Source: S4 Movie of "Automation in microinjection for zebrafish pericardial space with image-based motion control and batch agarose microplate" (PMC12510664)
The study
The authors build a robotic system that uses an image-recognition model to choose an injection point in the pericardial space (PCS) of zebrafish larvae, then drives a glass capillary needle to it. They test it with dyes and human cancer cells for making xenograft models.

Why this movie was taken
It records a run with HCT116 human colorectal cancer cells. Larvae are wild-type AB, 2 days post-fertilization, PTU-treated to reduce pigment and anaesthetised, lying on their sides in grooves of an agarose plate with 12 grooves; a rotation stage brings them into view in turn. It is a screen recording of the control software: stereomicroscope view at upper left (Main View), an unused Sub View with a company logo at right, and stage and pump controls below. The red dot appears to be the target point chosen by the model. Cells were stained with CM-DiI, but this is not a fluorescence view. The printed elapsed time runs from 00:00:00 to 00:03:17. No scale bar is visible.

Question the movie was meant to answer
How does each automated injection proceed, where does the needle go in each larva, and what can be seen of the larva and injected material?

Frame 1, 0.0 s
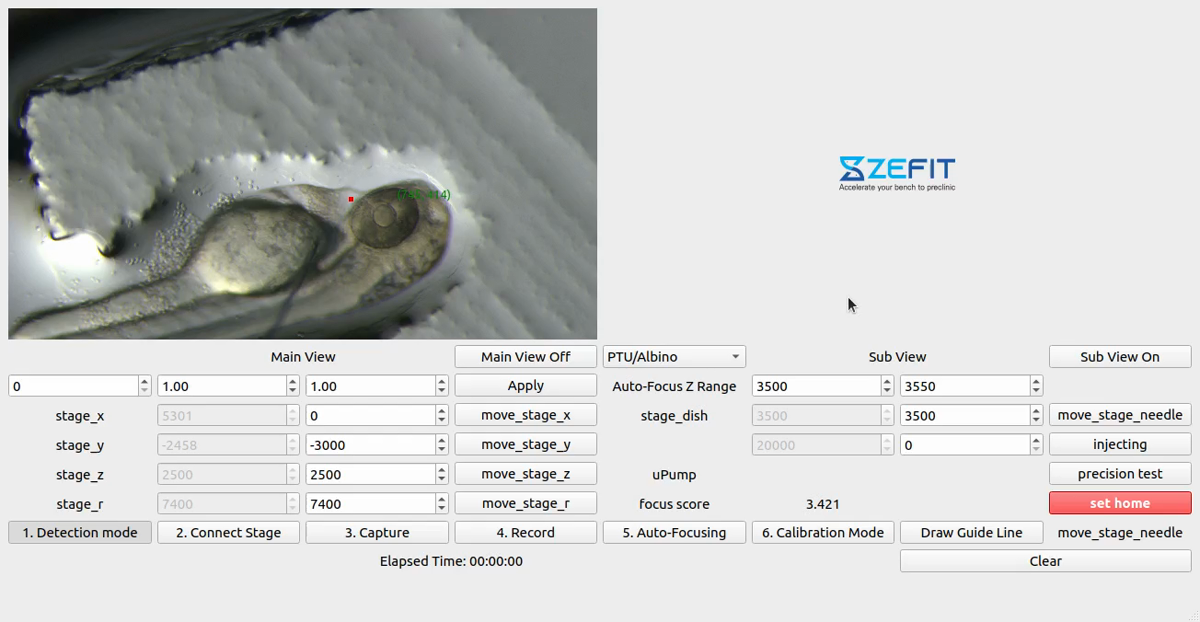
The system is a 2-day-old zebrafish larva about to host human colorectal cancer cells. Tricaine or a similar anaesthetic stills its skeletal muscle, while at this age the two-chambered heart normally keeps beating inside the pericardial space, a fluid-filled cavity between yolk and head. That cavity can hold a suspension of cells beneath a thin wall, and since adaptive immunity matures only weeks later, grafted human cells are not rejected by T cells, although innate phagocytes are already present. The experiment tests whether a needle can reach this cavity without hitting the heart, yolk or eye.

Here the larva lies on its side with its ventral surface toward the groove wall. Its rounded, granular yolk, still the main food store, narrows into the yolk extension toward the tail, and PTU has left the eye pale enough to show the lens. The target sits in the clear ventral region just beside the eye, toward the front of the pericardial area. The heart chambers cannot be resolved, and one still cannot show beating.

Small round bodies already lie in the medium around the yolk and over its extension. They are probably HCT116 cells shed from the needle or an earlier injection, but without fluorescence their identity is unproven. No needle is clearly entering the larva yet.

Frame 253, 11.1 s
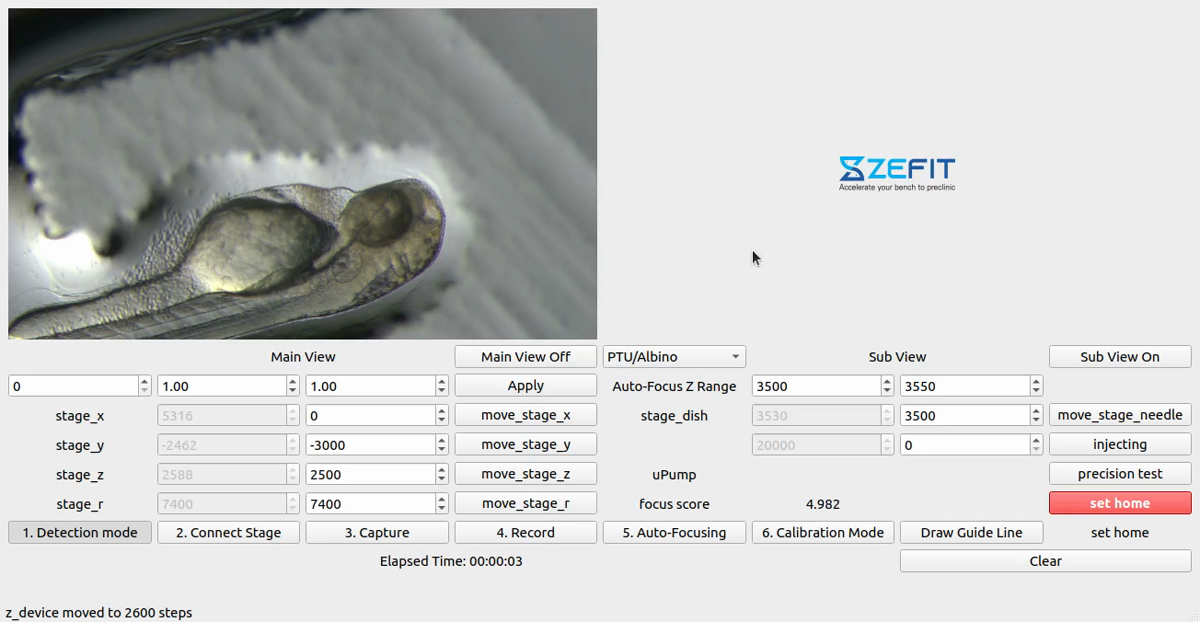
The larva stays still while its optical section changes. Head, yolk and trunk shift together by a small amount as the stage moves, with no bending of the body, so this is transport rather than swimming and fits continued anaesthesia. As the focus moves, the yolk margin and trunk sharpen while the near eye's lens and the agarose surface blur. The view has therefore probably gone deeper, toward the body midline, where the heart and pericardial cavity lie, although the chambers still cannot be resolved.

The small round bodies now appear crowded along the outline of the yolk and its extension, keeping their place relative to the larva. Before the focus moved, some lay separately in the fluid, clear of the body outline. That fits loose cells, probably HCT116 expelled while the needle was being prepared, or debris, better than the larva's own skin, though bodies touching the outline could still be skin.

A dark streak crossing the trunk behind the head has faded and may have been an out-of-focus needle. The target has disappeared, and no puncture or swelling of the cavity is visible. The clear wedge between yolk and eye is still bright, a useful baseline for any injected material.

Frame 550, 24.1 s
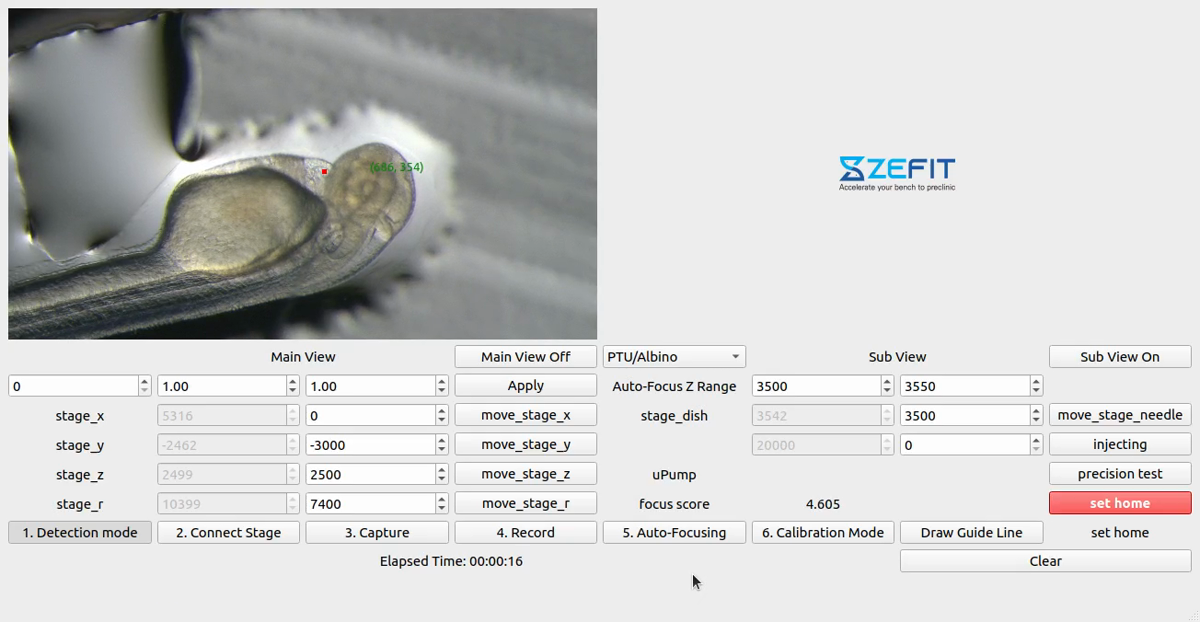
The first larva receives the needle, and its pericardial region probably takes up HCT116 cells before it leaves the view. By 13 s a thin, tapering capillary crosses the trunk just behind the head from the dorsal side, supporting the earlier streak as the needle. As it arrives the eye shifts slightly toward the ventral outline, so the soft, anaesthetised body is pushed or rolled. Through 15 s the wedge between yolk and eye stays fairly pale. At about 15.8 s it darkens in one step, and the front yolk margin retreats and becomes notched while the needle hardly moves.

Fluid filling the space and pressing on the soft yolk explains this better than a static push. After withdrawal, at 19 to 20 s, the wedge is still granular and brownish, as a mass of CM-DiI-stained cells would probably look. No clumps spread over the skin, no yolk spills and the body does not bend. Single cells are not resolved.

A second larva then rotates in, its target in the clear space between yolk and eye, within the pericardial region. Rounded outlines behind the eye probably include the otic vesicle, the developing inner ear. Its yolk has a smooth outline with few surrounding round bodies, making debris or shed cells likelier around the first larva. A dark blur behind the head is probably the approaching needle; contact is not evident.

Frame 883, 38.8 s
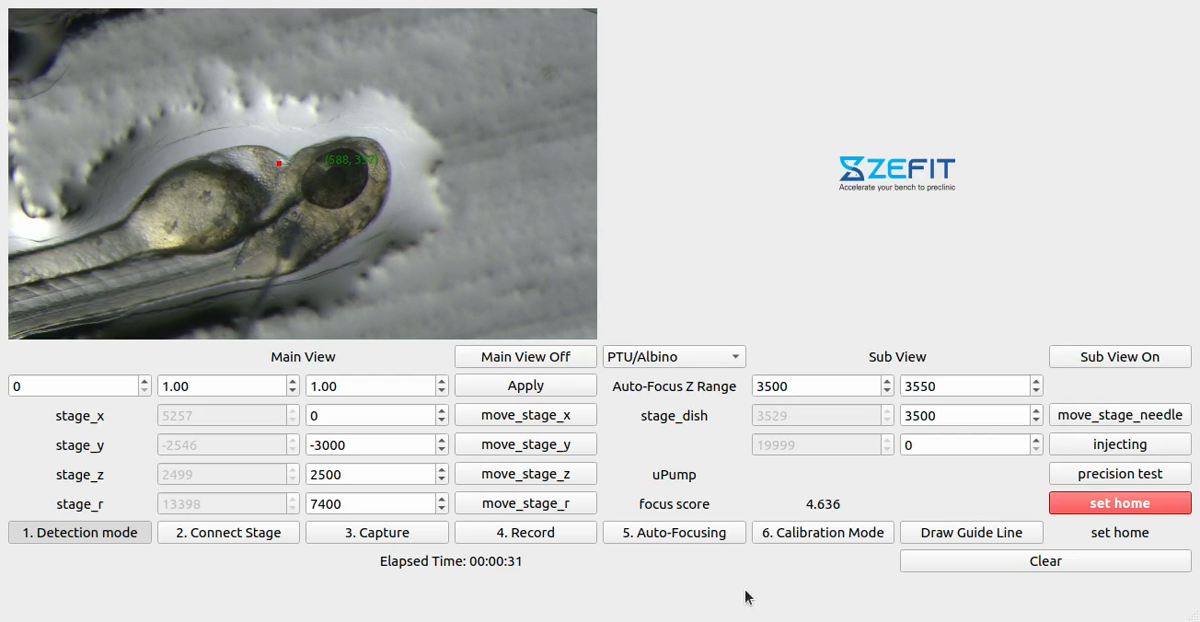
The second larva probably receives cells in its pericardial region, more gradually than the first. The capillary comes in from the dorsal side by about 27 s, crosses the trunk behind the head toward the gap between yolk and eye, and is gone by 34 s. As it advances the eye moves toward the ventral outline, probably a passive push or roll. Two dimensions cannot show where it pierces skin or how deep it goes.

The front yolk margin first looks blunter as the needle arrives. While the needle is held, at 28 to 33 s, the wedge beside it slowly becomes darker and browner, whereas the main yolk does not darken. Once the needle is out, at 34 s, a rounded brownish body lies between front yolk and otic vesicle, where none was visible before. It is probably injected HCT116 suspension, although heart tissue displaced by fluid is possible. No cells spread over the skin, no yolk leaks and the body does not bend.

A third larva then arrives, its target in the clear space between yolk and eye. Its dark eye and irregular dark patches over the yolk suggest more retinal and skin melanin; PTU blocks new synthesis but does not erase existing pigment. A dark blur over its dorsal side behind the head is probably the needle approaching above the focal plane.

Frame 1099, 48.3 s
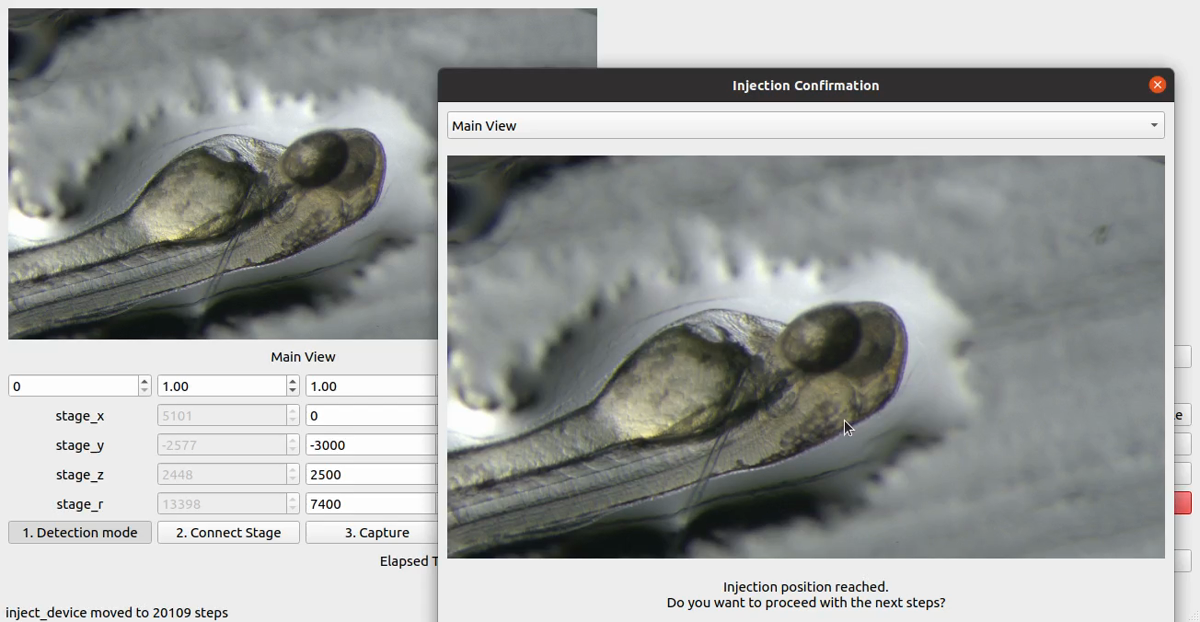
The third larva now holds the needle in place, and it has probably been rolled slightly by the push. The capillary crosses the trunk behind the head and can be followed to the front edge of the yolk, confirming that the earlier blur was the needle. As it arrives, the eye shifts ventrally relative to the head outline and looks more oval, while pigment patches, probably melanophores, become visible along the back of the head. Refocusing alone would not move the eye this way, and there is no tail flick or bending, so the anaesthetised body probably turned passively.

The front of the yolk looks flattened beside the pericardial region, as in the second larva, but the roll changes the outline too. No yolk escapes, suggesting that its surface layers are intact. Larva and needle then stay nearly still for about five seconds while the system waits for confirmation. The cavity does not swell and no cells appear, so HCT116 delivery has probably not begun.

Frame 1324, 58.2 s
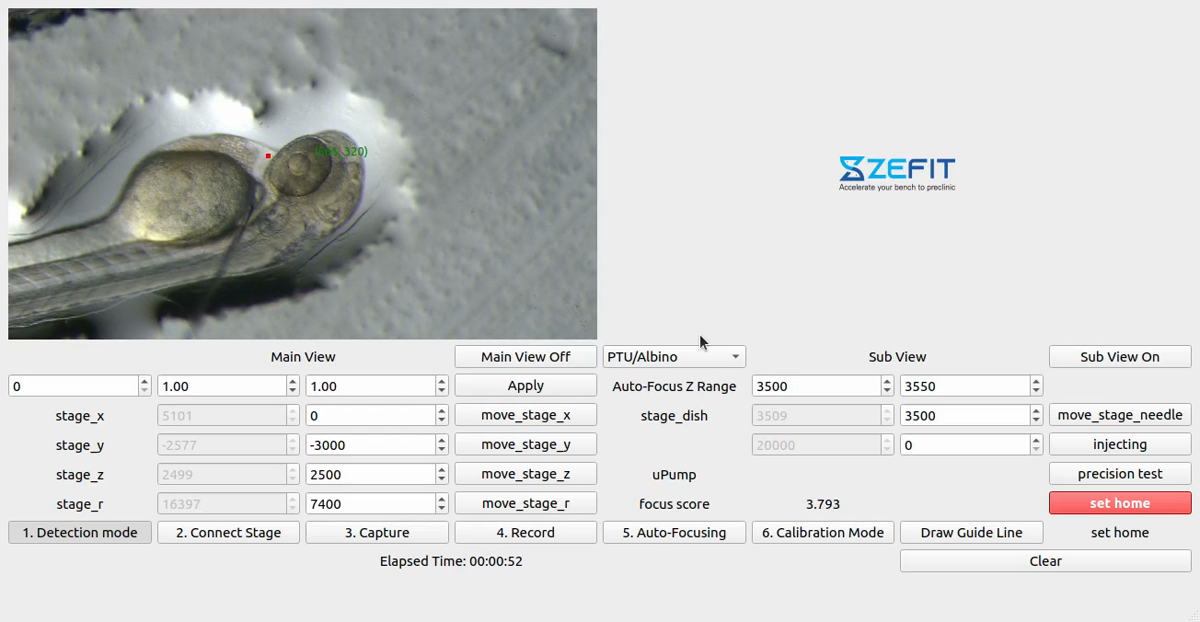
The third larva receives a burst of cell suspension, and much of it escapes over the skin. From about 50 s a brownish, soft-edged cloud appears at the front yolk beside the needle, and by 51 to 52 s it spreads up between yolk and eye. It hides the front yolk margin while the eye stays sharp, so a focus change does not explain it. The cloud persists at 53 to 54 s as the needle retracts.

When focus then moves up to the near eye's lens, at 54.5 s, many small round cells become distinct over the front yolk, across the trunk behind the head and beyond its dorsal edge, with a small cluster outside the ventral outline. Cells lying loose outside the body and on its near surface show that these, very probably HCT116, leaked or were expelled outside. Some suspension may have entered the pericardial space, but this view cannot separate the two. There is no body bend or obvious loss of yolk.

A fourth larva then arrives. Its paler eye shows the lens clearly, suggesting less retinal melanin than in the third. The target lies at the ventral edge of the pericardial region between yolk and eye, and the needle already forms a dark streak behind the head; entry is not evident.

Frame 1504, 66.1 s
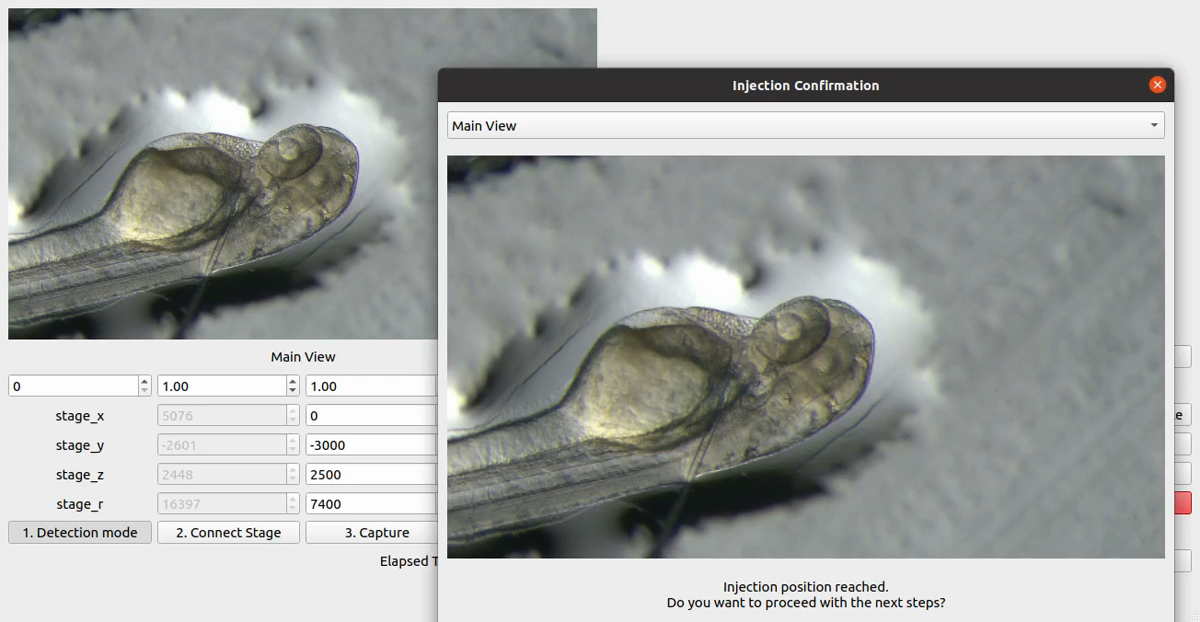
The fourth larva now holds the needle in place, and its pericardial region probably fills in two pulses. The capillary meets the back behind the head at about 62 s, where the outline dents slightly, and runs toward the gap between yolk and eye. The eye also shifts ventrally in the head by 62.6 s, suggesting the same passive roll as in the third larva.

Eye and needle then barely move. At about 64.3 s, and again at 65.4 s, a brownish zone widens between the front ventral yolk and the body wall, and the bright yolk margin is pushed back and becomes scalloped. Sudden steps in a larva already at rest fit pulses of HCT116 suspension better than needle pressure, rolling or refocusing. The zone stays within the body outline and no cells scatter over the skin, unlike in the third larva, so much of it is probably inside. Single cells are not resolved, and no yolk visibly escapes. The delivery occurs while confirmation is pending.

The pebbled cells between yolk and eye are probably the larva's hatching gland, which lies here at this age. Their texture alone is not evidence of a graft.

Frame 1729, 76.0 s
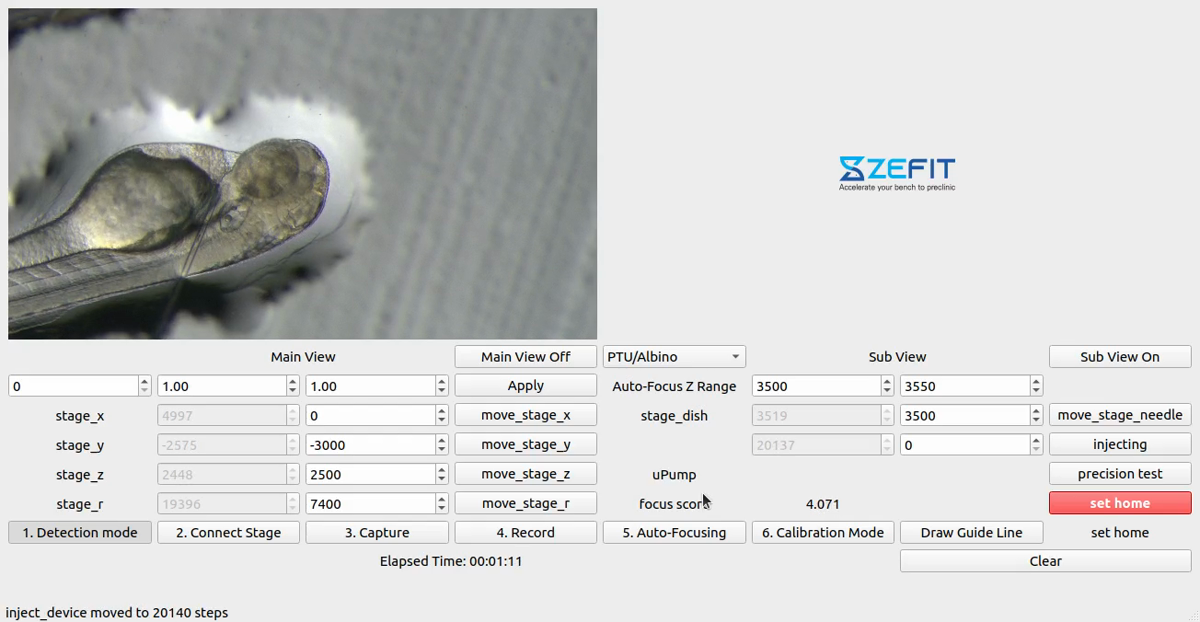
The fourth larva is released with its probable cell dose still in place, and a fifth larva now holds the needle. At 67.5 to 68.6 s, after the needle has backed out, the fourth larva's brownish zone remains between front yolk and body wall and its scalloped yolk margin has not sprung back. That favours retained suspension over a push from the needle, which should relax on withdrawal. No clumps cover the skin, and eye and body outline are intact. The view is too brief to show whether the cells stay.

In the fifth larva, the target lies in the clear space between yolk and eye, within the pericardial region. The oval structure behind the eye is probably the otic vesicle. By 76 s the capillary reaches the back behind the head, where the outline pinches inward, and runs toward that space. The eye and probable otic vesicle shift slightly toward the yolk while the snout barely moves, and the yolk–eye gap looks narrower. The soft head is probably being pushed and slightly rolled, although focus also changed. The gap is still pale: no tail flick, cavity swelling or cell release is visible.

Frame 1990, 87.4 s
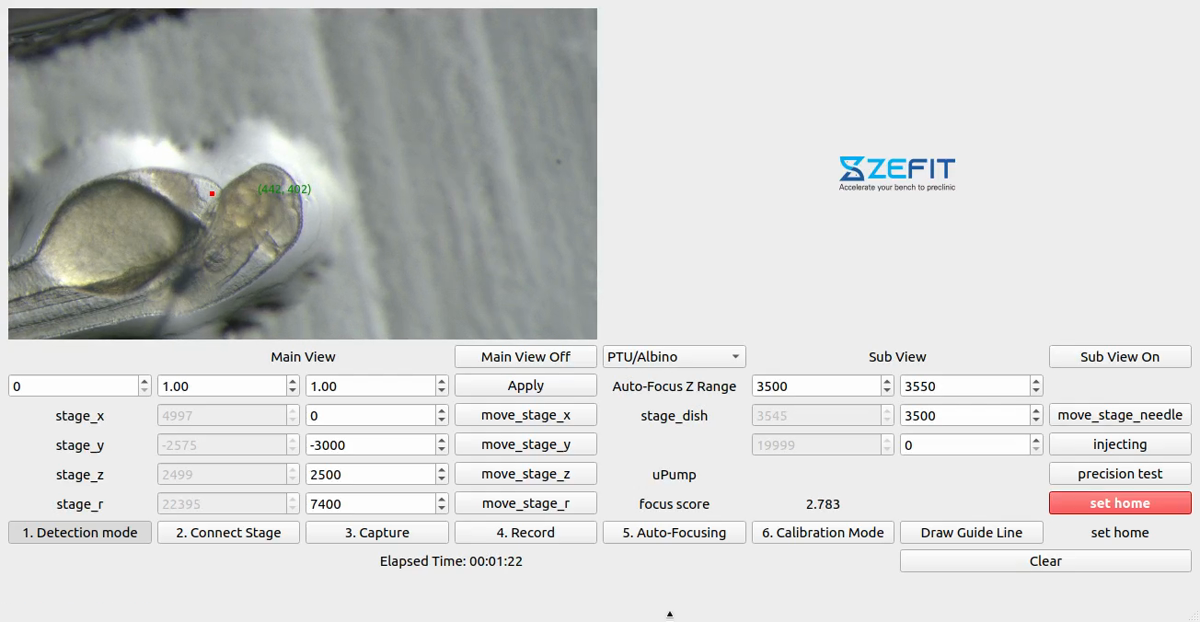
The fifth larva probably receives cells in a single pulse, then is released with them in place. While confirmation is pending, the capillary crosses the back at the inward pinch and runs to the front of the yolk, whose ventral margin is dark and irregular. For about two seconds nothing changes. At about 80.5 s the region between yolk and eye turns brownish and granular in one step and the dark yolk margin shifts, while the eye holds still. A static push would not act so abruptly, so a pulse of HCT116 suspension is the better reading.

The needle backs out at about 82 s and is out of the body by about 82.6 s. The brownish region persists within the body outline at 83 s, so at least some material is probably retained there. No clumps cover the skin, no yolk spills and the body does not flick. Single cells are not resolved.

A sixth larva then arrives with a smooth, rounded yolk. A clear, thin-walled bulge between yolk and eye is probably the pericardial cavity, though the heart is not resolved. The target lies near its front, ventral edge. The dark streak across the trunk behind the head is probably the approaching needle, and entry is not evident.

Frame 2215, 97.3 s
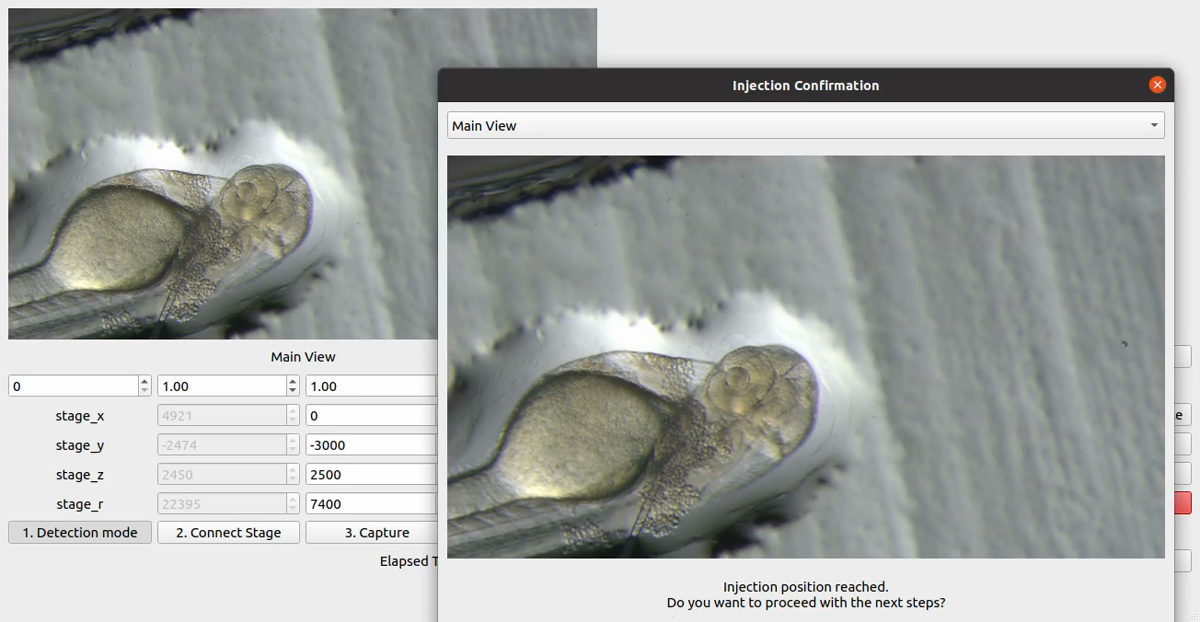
The sixth larva gives the clearest view yet of human cells leaving the needle, but most appear to miss or escape the pericardial cavity. At 91 to 92 s the capillary crosses the trunk behind the head to the front of the yolk, and small rounded bodies line up inside its shaft, probably HCT116 cells queued for release; no cell mass surrounds it yet. By about 93 s a clump of small round cells surrounds its end. By 97 s clumps cover the tissue between yolk and head and lie on both sides of the shaft, back toward the dorsal edge of the trunk.

Their emergence at the needle makes HCT116 cells very likely; adhesion between these epithelial cancer cells may explain the clumping. A sealed cavity should not let cells spread this way, so they are probably flowing back along the shaft and over the skin. The clear ventral wedge between yolk and eye neither darkens nor swells, unlike in the fourth and fifth larvae, so little reaches that part of the cavity, although some could lie deeper. Its pebbled hatching-gland cells were visible beforehand.

The yolk stays intact and the body does not flick. Cells emerge while confirmation is still pending, as in earlier larvae.

